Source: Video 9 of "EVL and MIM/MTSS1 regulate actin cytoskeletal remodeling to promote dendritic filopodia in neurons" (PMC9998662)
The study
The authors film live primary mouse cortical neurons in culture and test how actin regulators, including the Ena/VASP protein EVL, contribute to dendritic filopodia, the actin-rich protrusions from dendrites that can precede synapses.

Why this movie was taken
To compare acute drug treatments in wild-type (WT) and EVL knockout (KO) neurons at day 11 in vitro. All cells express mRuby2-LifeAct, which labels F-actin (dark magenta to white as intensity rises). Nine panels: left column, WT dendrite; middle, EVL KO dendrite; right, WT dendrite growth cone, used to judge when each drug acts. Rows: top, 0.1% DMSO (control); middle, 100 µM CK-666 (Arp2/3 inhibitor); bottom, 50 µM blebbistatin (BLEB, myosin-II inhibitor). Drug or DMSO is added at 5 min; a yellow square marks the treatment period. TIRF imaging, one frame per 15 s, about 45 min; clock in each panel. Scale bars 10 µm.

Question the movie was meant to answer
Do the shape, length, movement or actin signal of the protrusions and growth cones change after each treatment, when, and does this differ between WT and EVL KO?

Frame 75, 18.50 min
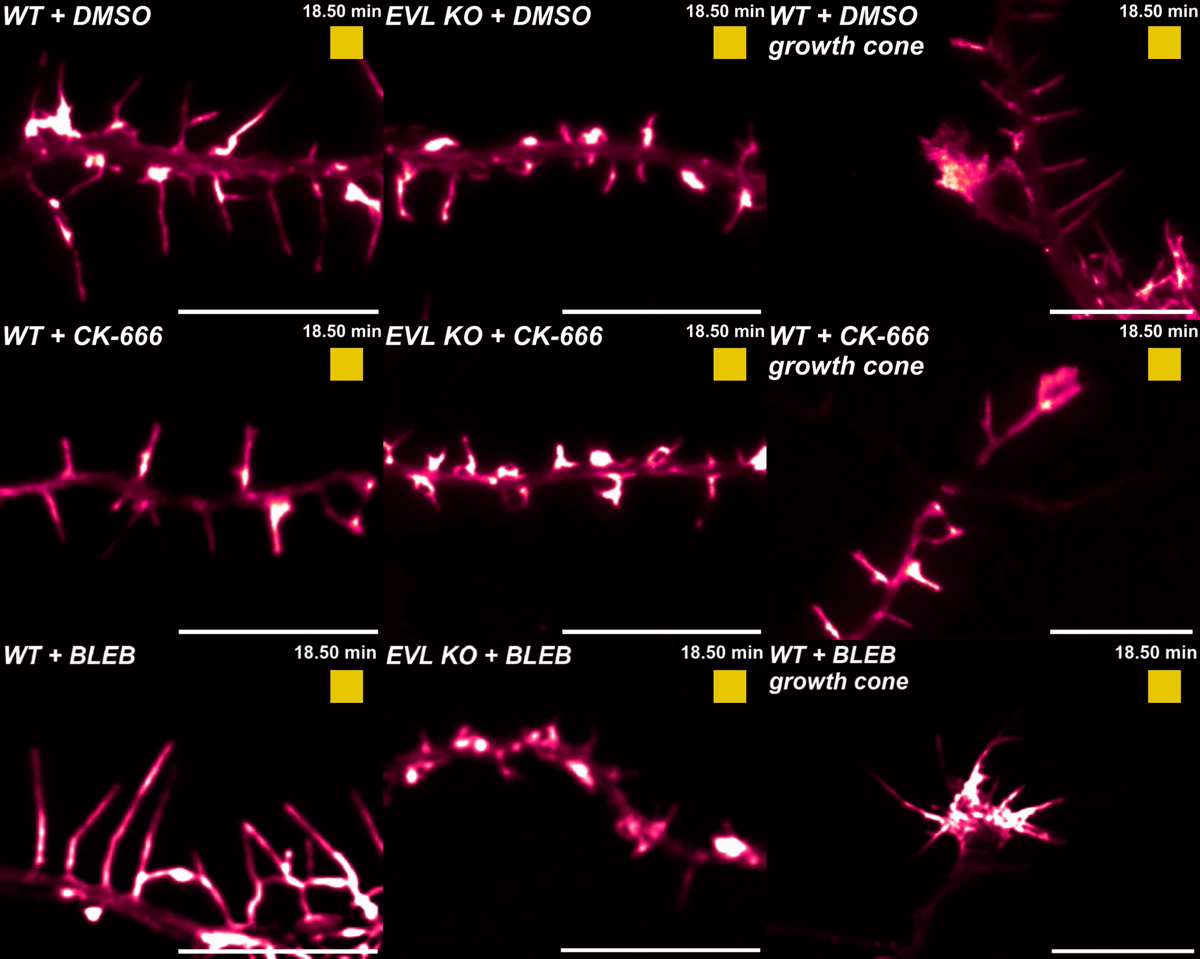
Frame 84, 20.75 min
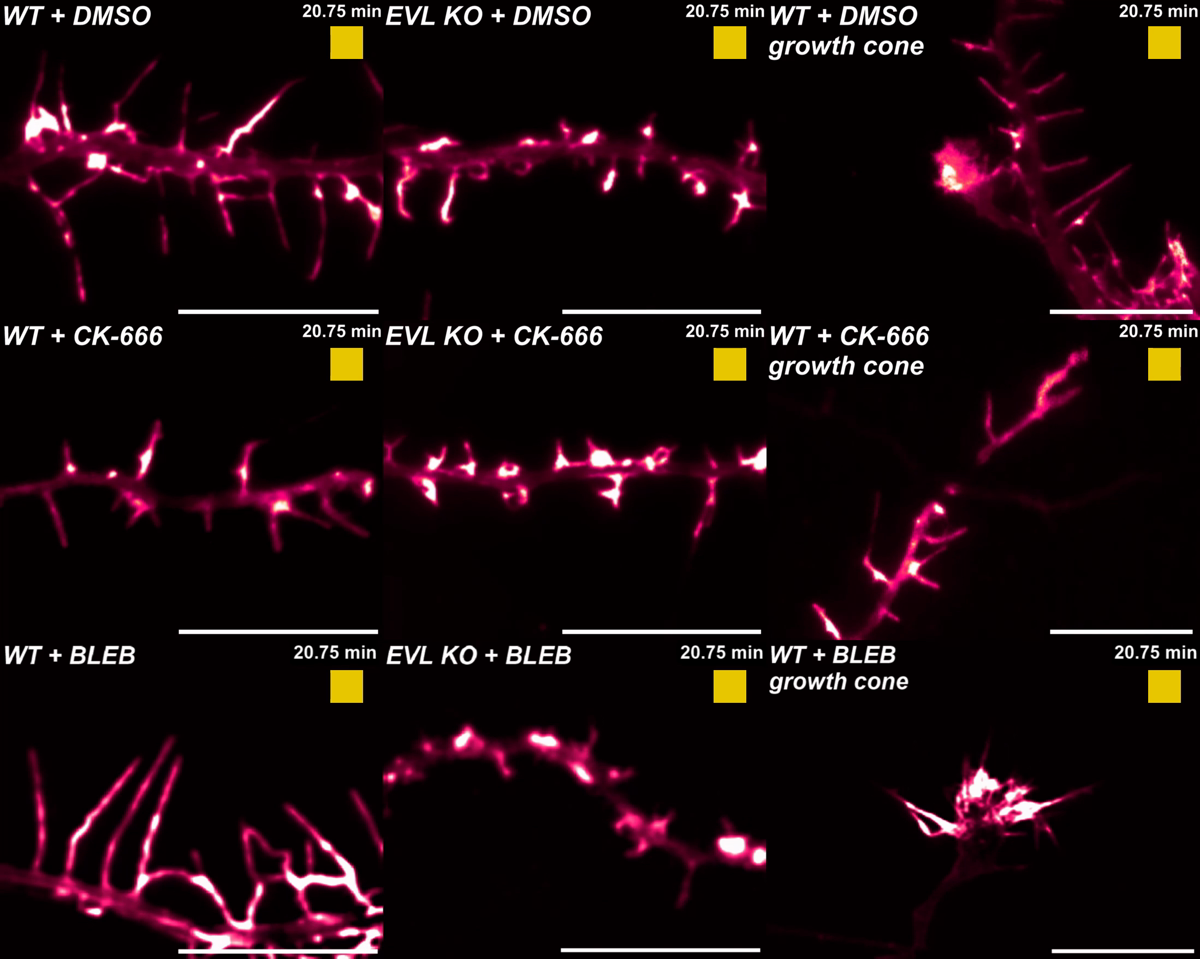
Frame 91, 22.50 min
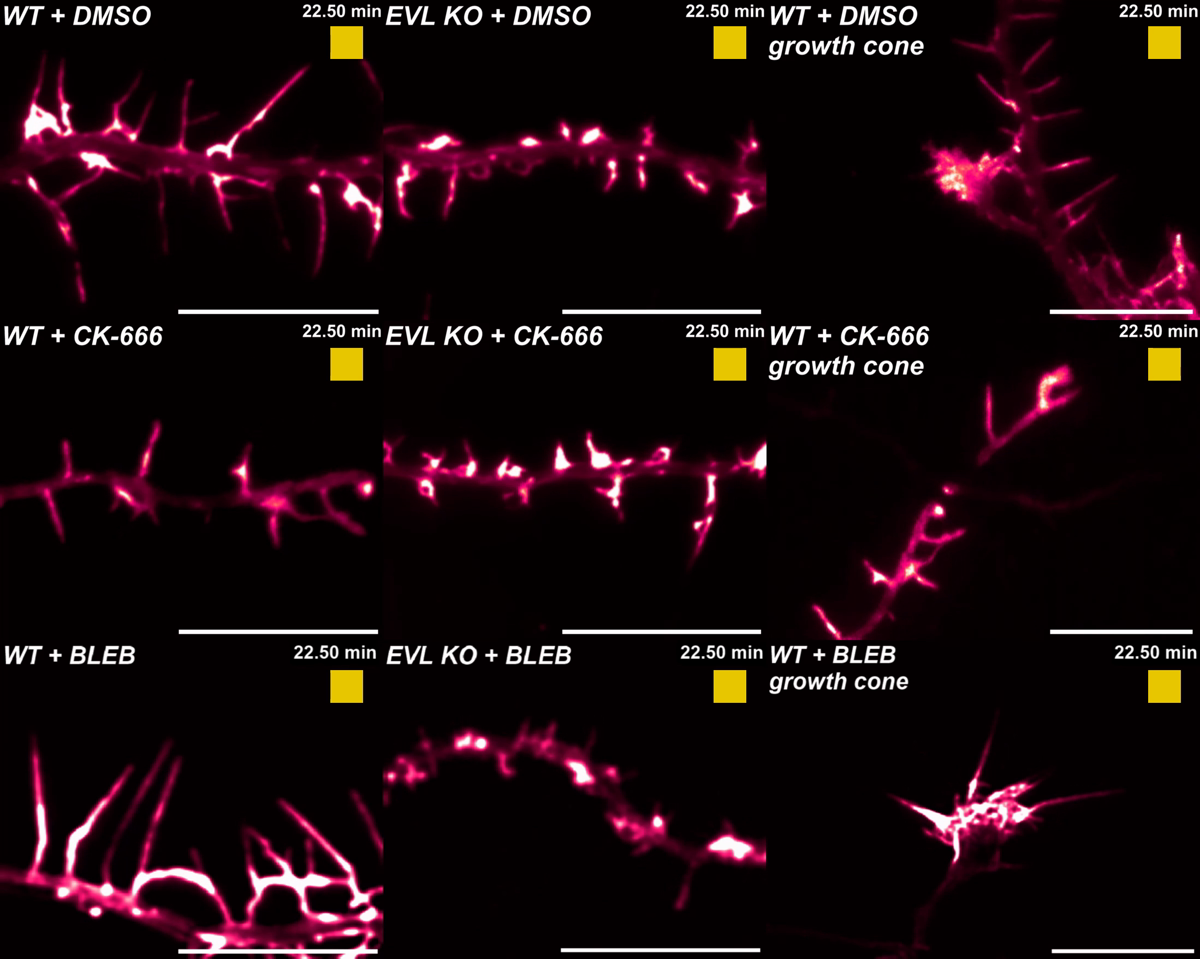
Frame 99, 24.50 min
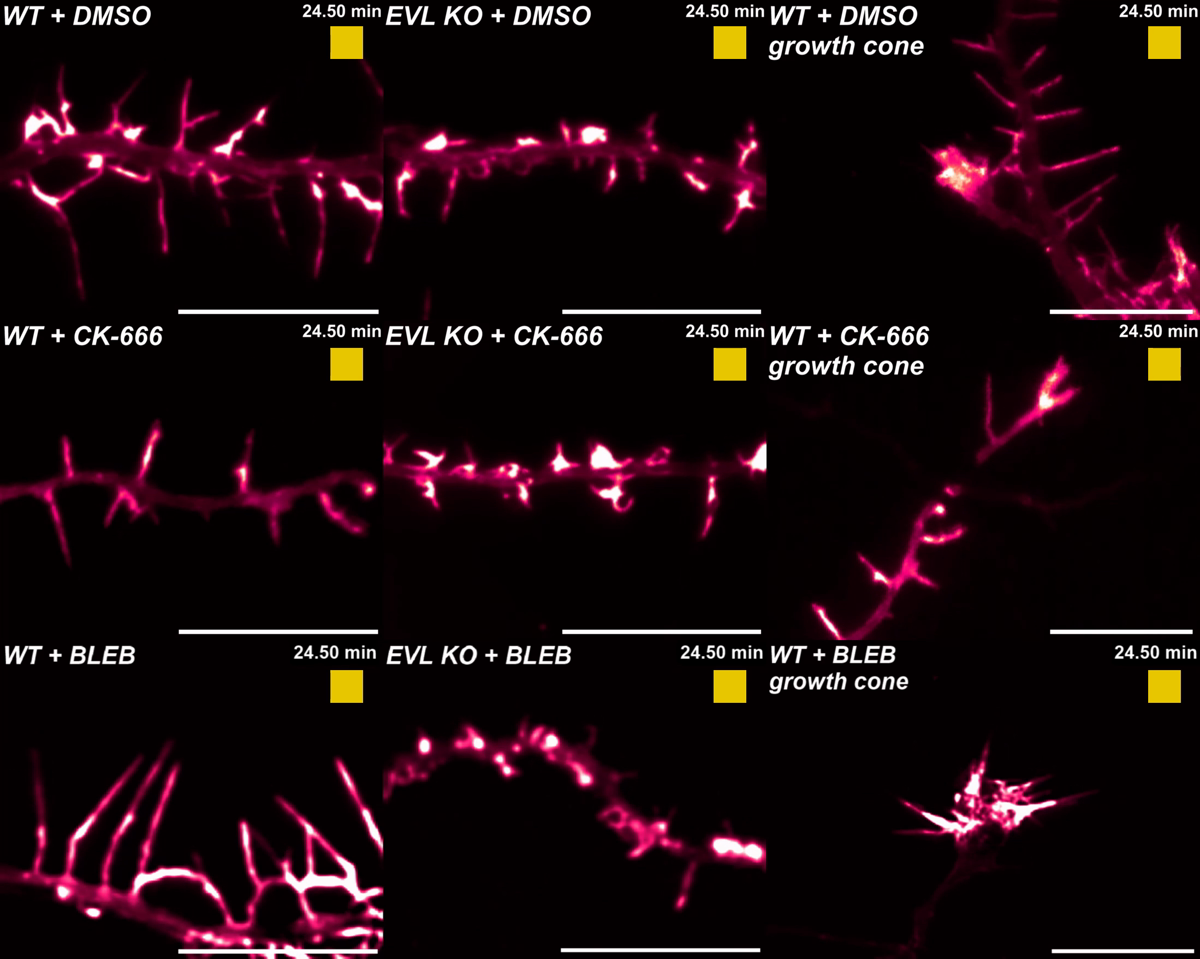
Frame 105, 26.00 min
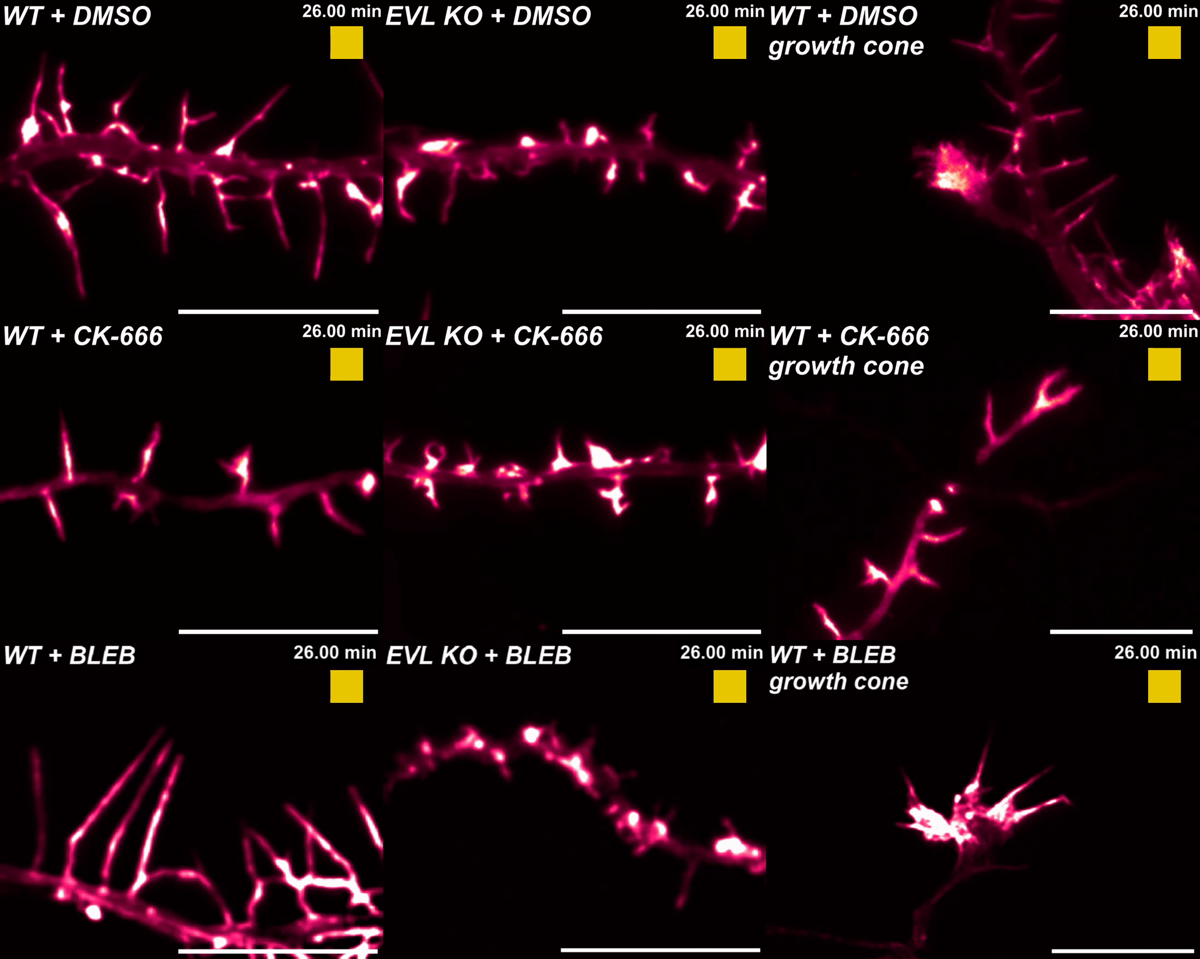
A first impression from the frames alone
Without EVL and under Arp2/3 inhibition, one site twice builds the longest new process, dim and thin over a base that stays dense. Seen: a stubby clump sends out a process at 17.75-18.25 min that exceeds 5 µm near 22 min and collapses to under 3 µm by 26 min. The same site grows again from 36.5 min to over 7 µm by 37.5 min, and a second site adds a straight filopodium of over 2 µm by 40.5 min. The pre-drug KO dendrites mostly carry short clumps, and the KO dendrite in DMSO shows no comparable outgrowth. The base does not visibly empty, so growth does not need to consume the local dense actin. Inference: Arp2/3 inhibition frees actin for another elongator (formin, Mena or VASP) that remains at particular sites, and the dim shaft means few filaments. One cell, and lifting out of the TIRF field could dim the shaft.

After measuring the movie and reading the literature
Long thin process regrows under Arp2/3 inhibition without EVL
In the one filmed dendrite that lacks the actin-elongating protein EVL and was given an Arp2/3 blocker, one stubby clump sent out, shortened and re-sent a long thin process, an event the authors already show in their Figure 8B and explain much as the first reader did.

The decisive tests cannot be run here: there is 1 KO + CK-666 dendrite, no CK-689, no membrane or tip marker, and no formin, MENA or VASP perturbation. The cause and the elongator are therefore untested.

What is seen is real. Dendrites without EVL carry short, actin-dense clumps. In the CK-666 dendrite, one clump of about a dozen (by eye) builds a long thin process. Its reach is flat near 1.7 µm until 18 min, rises to 5.3 µm at 21.75 min and falls to 2.5 µm by 26 min. A small regrowth to 3.4 µm at 32.5 min was missed by the first reader. The large regrowth begins near 36.5 min and passes 7 µm at 37.5 min, after which the tip meets the scale bar. A second site extends to about 2.2 µm at the panel edge, and clears 1.5 µm beyond its old footprint only at the lowest threshold.

None of 3 KO dendrites without inhibitor grew more than 2 µm beyond its early footprint (KO DMSO about 1.1 µm; Video 3 about 1.0; Video 4 about 1.9), nor did KO + blebbistatin. Against a specific reading, the WT DMSO dendrite also makes a long transient outgrowth, which passes under the yellow square and which my first measurement hid. Long outgrowth by itself is thus not a mark of CK-666, though among the KO dendrites counted it appears only there.

Two inferences of the first reader do not hold firmly. The base signal changes to 0.72, 1.42 and 0.85 of its prior value at the three growth starts, neighbours vary by up to 18%, and similar drops occur without outgrowth. So the movie cannot say whether local actin is consumed. The process also lies partly outside the TIRF field, so a dim shaft does not show few filaments and the speed of the second growth is unreliable. The first growth does advance from the base frame by frame. The stub stays longer than at baseline between episodes, so regrowth from a remnant explains the repetition without a special site.

The source paper has this already. Figure 8B draws this dendrite, with outgrowth, shorter remnant, longest outgrowth and the second protrusion at the other end. Figures 8C-D show delayed rises in KO speed and length under CK-666, with KO DMSO flat. The authors propose a switch to formin-mediated polymerisation, with MENA as another candidate. Fibroblasts losing Arp3 behave comparably through FMNL formins. What remains new is the re-use of one site, seen once, with simple rivals.

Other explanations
1. Process moved into the TIRF field. For: gaps, isolated tip spot, patches ahead of the tip, brief loss at frame 167. Against: first growth advances over frames 73-79 and shortens gradually over 88-105. About 10% as the whole account of the first outgrowth; about 30% for much of the apparent speed of the second.
2. Spontaneous rare outgrowth. For: one dendrite per condition; a long transient outgrowth in WT DMSO; V4 untreated KO reaches about 1.9 um. Against: 0 of 3 KO dendrites without inhibitor exceed 2 um, and population data. About 15%.
3. The repeat is regrowth of a filopodium that never fully retracted, with no special local elongator. For: reach between episodes stays 2.2-3.4 um against a 1.7 um baseline. Against: nothing separates it from a retained elongator. About 65% as the account of the repetition.
4. Off-target drug effect. CK-689 absent. About 10%.

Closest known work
Nearest: PMC9998662 (source, opened): same dendrite, same event, same explanation. Left as new: only the remark that one site is re-used, n = 1 site.
PMC7882613 (opened in passages): induced Arp3 loss in fibroblasts gives many filopodia with FMNL formin upregulation and calls Ena/VASP not obligatory. Same logic; differs in cell type and slow genetic loss.
PMC5651867 (opened in passages): multi-cycle filopodial extension with myosin X. Repeated extension is the same; the second phase starts at the old tip, with Arp2/3 present.
PMC10047565 and PMC2229861 (search results only): several factors or mDia2 in filopodia. Hotulainen 2009, Spence 2016 and Kawabata Galbraith 2018 are cited by the source for DF elongation after Arp2/3 inhibition; not found in searches 24-26, not opened.

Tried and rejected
First tip tracker needed connected pixels and underestimated length because the dim shaft has gaps; its base box was misplaced. Replaced.
First panel comparison masked the top strip and square and gave a false zero for WT DMSO; corrected at three thresholds and by eye.
My first submission treated the base dimming at first launch as a clear contradiction and said neighbours changed little; two of four neighbours fell 14-18%, and the site shows equal or larger drops in 6% of windows. Withdrawn. Base signal and length are uncorrelated (r = 0.14; -0.03 from frame 61).
A search for dendritic filopodia re-emerging at one site found nothing on point.

